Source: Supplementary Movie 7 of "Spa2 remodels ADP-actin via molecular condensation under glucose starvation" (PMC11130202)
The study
The authors remove glucose from living budding yeast, which lowers cellular ATP, and ask which proteins act on the actin cables (thin bundles of actin filaments) and how. Spa2 is a scaffold protein of the polarisome, a complex at the bud tip. They cut Spa2 into fragments to find out what each part does.

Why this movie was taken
It compares three GFP-tagged Spa2 fragments in living cells during glucose starvation. Left panel: Spa2(1-535)-GFP; middle: Spa2(281-535)-GFP; right: Spa2(1-281)-GFP, the part predicted to be intrinsically disordered. Each panel shows different cells. The grey signal is the GFP-tagged fragment; actin itself is not labelled. Cells were held on concanavalin A-coated coverslips and imaged by spinning-disc confocal microscopy with a super-resolution module. The printed clock runs from 00:00 to 05:00 (min:s) over 6 frames, covering 0 to 5 min of glucose starvation. Scale bar 2 µm.

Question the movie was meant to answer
Does the distribution of each Spa2 fragment in the cell change during 5 min of glucose starvation, and do the fragments differ?

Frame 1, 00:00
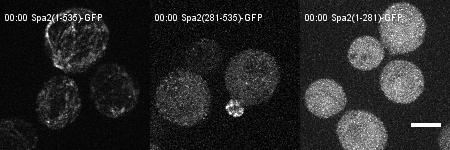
In budding yeast, the polarisome gathers at the growing bud tip, where Spa2 scaffolds partners that include the formin Bni1. Formins assemble actin cables, the tracks along which myosin V carries secretory cargo into the bud. Cable turnover consumes ATP. In other work, yeast ATP falls about sevenfold within 30 s of glucose withdrawal (PMC7618711), and actin patches lose their polarity while cables remain in living cells (PMC5349148). This experiment asks which part of Spa2 redistributes under that stress, and whether segments 1-281 and 281-535 can act alone or only when joined.

At the start of the starvation record the three fragments already occupy different places. Spa2(1-535) forms a faint meshwork across the cell interior and patches at the cortex. The largest cell already has one continuous cortical strand, about 3 µm long, ending at its brightest cortical patch. The strand may be an actin cable, but actin is unlabelled; cortical membranes are an alternative, and super-resolution processing can make noise look fibrous. Spa2(281-535) is dispersed through the larger cell bodies but about 2.5 times brighter in one small bud, mostly as foci along its cortex, so this segment probably retains some ability to reach or stay at a growth site. Spa2(1-281) fills the cytoplasm almost evenly. A small cell that is probably the bud of a larger neighbour is no brighter than it, so this segment alone shows no sign of polarised anchoring, though no bud as small as the other panel's is in view.

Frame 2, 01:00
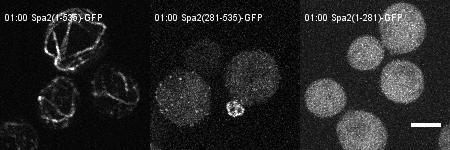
Within a minute of glucose loss, Spa2(1-535) gathers onto a few long, continuous fibres. In the largest cell, its patches and meshwork give way to bright fibres that span the cell, follow the cortex and converge on the cortical patch that was already brightest at the start, so the network probably grows from a site in place before the response. The spaces between fibres lose almost half their signal while the whole cell loses much less, so existing protein has probably moved onto the fibres, since a minute is too short for much new synthesis. The two dimmer, smaller neighbours respond in the same minute with thinner fibres; in the lower one, a thin strand from a new bright cortical spot crosses the cell to join a curved cortical fibre.

Length, continuity and convergence fit actin cables better than the membranes or processing noise considered earlier. Spa2 may bind cables whose turnover has slowed as ATP falls and draw them into thicker bundles, but without an actin label, self-assembly of the fragment into filaments remains possible.

Spa2(281-535) keeps its foci in the small bud and shows at most a few faint puncta in one large cell, while Spa2(1-281) stays diffuse. So far, neither segment alone reproduces the response, suggesting that the two must be joined.

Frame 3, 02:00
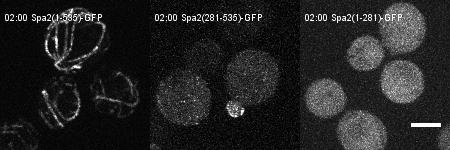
The Spa2(1-535) network is now rearranging as well as consolidating. In the largest cell, several separate fibres run side by side and meet at the same cortical site as a minute ago, with a bright thickened segment close by. In the lower neighbour, a bright straight fibre now runs from the cortical spot nearly the length of the cell and ends apart from the curved cortical fibre, which is brighter and more sharply defined. A minute ago a thinner strand from that spot joined the curve, so either that contact was released and the strand swung aside, or a different fibre has come into view.

In the largest cell the meeting point stays put while fibres shift and straighten. This suggests tethered, still-mobile bundles, as expected if formins at a polarity site hold cable ends, though movement through the focal plane could also make fibres seem to change. Spa2(1-535) probably stays bound and may join neighbouring filaments laterally, but self-assembly remains open.

Spa2(281-535) still occupies the small bud, its foci less separate, with only sparse puncta in the large cells. Spa2(1-281) remains diffuse. Neither forms fibres, so the case for needing both segments strengthens.

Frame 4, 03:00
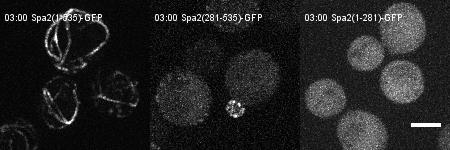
The Spa2(1-535) bundles make and lose contacts at this step. In the lower neighbour, the two long fibres, separate a minute ago, now meet at the end of the cell away from the bright cortical spot and share a thick, bright segment that bends along the cortex. The cortical spot now carries at least two strands. In the largest cell, fewer parallel fibres remain in view and they come together just short of the same meeting site. The long outer fibre, which reached that site a minute ago, now fades out about 2 µm from it.

Lateral zippering would explain the new junction: Spa2(1-535) on one bundle may capture a neighbour where they touch. Contact between fibres was also seen in this cell at 01:00 and was not seen at 02:00, so joining is not simply progressive. The outer fibre's lost end could mean detachment from its anchor, local disassembly or tilting out of the focal plane, and self-assembly of the fragment remains possible.

The network as a whole persists through three minutes of starvation. Spa2(281-535) resolves again into distinct foci in the small bud, so their earlier blurring was probably not a lasting change. Spa2(1-281) stays diffuse.

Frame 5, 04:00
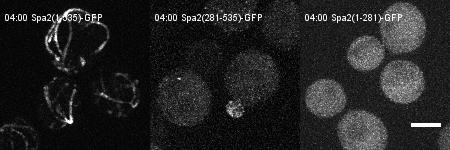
The Spa2(1-535) bundles are still rearranging at four minutes, with protein concentrating at junctions. In the lower neighbour, the fibre that curved along the cortex is now straighter and has pulled away from it, and the thick shared segment has shrunk to a compact bright spot. The partner fibre from the opposite cortical site has a gap, and that site has dimmed. In the largest cell, the fibres on one side persist, but the outer fibre has lost more of its visible length, ending almost 3 µm from the meeting site it touched at 02:00. The short cortical arc beside that site has split, leaving a detached bright clump.

Continued zippering could shorten and straighten bundles as they merge at a junction. The outer fibre's lost stretch and the clump fit a bundle that has come loose or broken. Turning out of the focal plane would look similar, so this is not clear evidence of disassembly.

The Spa2(281-535) foci in the small bud blur again, so they probably fluctuate while the bud stays enriched; one bright punctum in a large cell needs to persist before it counts as assembly. Spa2(1-281) remains diffuse, and neither segment alone forms fibres.

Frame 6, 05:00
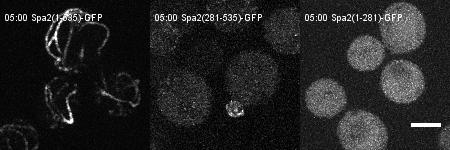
After five minutes of starvation, Spa2(1-535) still forms long, flexible fibres, although parts of the network have left view. In the lower neighbour, the fibre that had straightened is kinked again above the same bright junction, so the straightening was not steady shortening. Its partner can be followed once more as a faint, beaded line, so the gap at four minutes was probably movement through focus. In the largest cell, an oblique strand now bridges the inner fibre and the cortical one, as a cross-link or branch would, though fibres crossing at different depths could look the same. The outer fibre is dimmer and still ends nearly 3 µm short of the meeting site, so that gap, open since 03:00, was not a one-frame flicker. The clump nearby has moved inward and become a short rod.

Flexible fibres that touch and bridge fit Spa2(1-535) cross-linking actin cables. Five minutes of survival does not by itself show that it stabilises them, because in other work cables last 80 min in living glucose-starved yeast (PMC5349148). Actin is unlabelled here, so self-assembly is not excluded.

Spa2(281-535) resolves into bright foci in the small bud. The bud dims along with its mother, keeping it about 2.5 to 2.9 times brighter throughout, so the general dimming is probably bleaching. The large-cell punctum has gone, so it was not lasting assembly. Spa2(1-281) stays diffuse. Across this record only the joined fragment forms fibres: residues 1-281 appear necessary but not sufficient.

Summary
In budding yeast, Spa2 scaffolds the polarisome, whose formin Bni1 builds actin cables for transport into the bud. In other work, glucose withdrawal lowers ATP about sevenfold within 30 s (PMC7618711). At 00:00, Spa2(1-535) lies in cortical patches and a faint meshwork, with one continuous cortical strand in the largest cell. By 01:00 it has gathered onto long fibres in all three main cells; in the largest they converge on the cortical patch that was already brightest. From 02:00 the fibres rearrange. In the lower neighbour, fibres touch at 01:00, are apart at 02:00 and share a bright junction from 03:00. In the largest cell the outer fibre loses its visible connection to the meeting site at 03:00 and does not regain it, while a bridging strand appears at 05:00. Spa2(1-535) probably binds and bundles actin cables. Actin is unlabelled here, so self-assembly is not excluded, but in a companion record (Supplementary Movie 9) actin cables marked by Abp140 thicken into very similar bundles within a minute of starvation in spa2(1-535) cells. Spa2(281-535) stays enriched in one small bud, whose foci fluctuate, and is otherwise dispersed. Spa2(1-281) remains cytoplasmic throughout.

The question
Yes, the fragments differ. Spa2(1-535) redistributes from patches and meshwork (00:00) into bright fibres (01:00) that last to 05:00. Spa2(281-535) keeps its bud about 2.5 to 2.9 times brighter than the mother in every frame, and its large-cell puncta, such as the one at 04:00, do not persist. Spa2(1-281) is diffuse in every frame and only dims, probably by bleaching. Among these constructs, fibres need both segments joined; neither suffices alone. The same three patterns appear in the companion 2-deoxyglucose record (Supplementary Movie 8), where Spa2(281-535) also marks small buds. The movie answers the localisation question clearly for these few cells, with 00:00 against 01:00 the decisive pair. It only partly explains the response: there is no actin label, no glucose-fed control, only one small bud in view, and expression may differ between fragments. Residues 1-281 also include the SHD1 module, predicted to fold compactly (PMC12831199), so their contribution cannot be put down to disorder alone.

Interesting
First, Spa2(1-535) fibres in the largest cell converge on a cortical site that is already the brightest patch at 00:00 and moves little to 02:00; later the fibres meet slightly inward of it. A formin cluster or old polarity site may anchor them. Confidence is moderate; imaging Bni1, Bnr1 and a bud-scar stain alongside would test it.

Second, one long outer fibre in the largest cell reaches that site at 02:00 but ends about 2 µm short at 03:00 and nearly 3 µm short at 04:00 and 05:00, while a loose clump appears beside the gap. The bundle may have detached or been severed, or it may have tilted out of focus. Confidence in the gap is good, in its cause low. Fast volume imaging with an actin marker would decide.

Third, all three main Spa2(1-535) cells respond within the same minute, and the cell that starts dimmest keeps the faintest fibres. Fragment dose may therefore set how far bundling goes rather than when it starts. Confidence is low, with three cells and a single plane. Titrated expression with a single-cell ATP sensor, followed by glucose return, would test dose and reversibility.

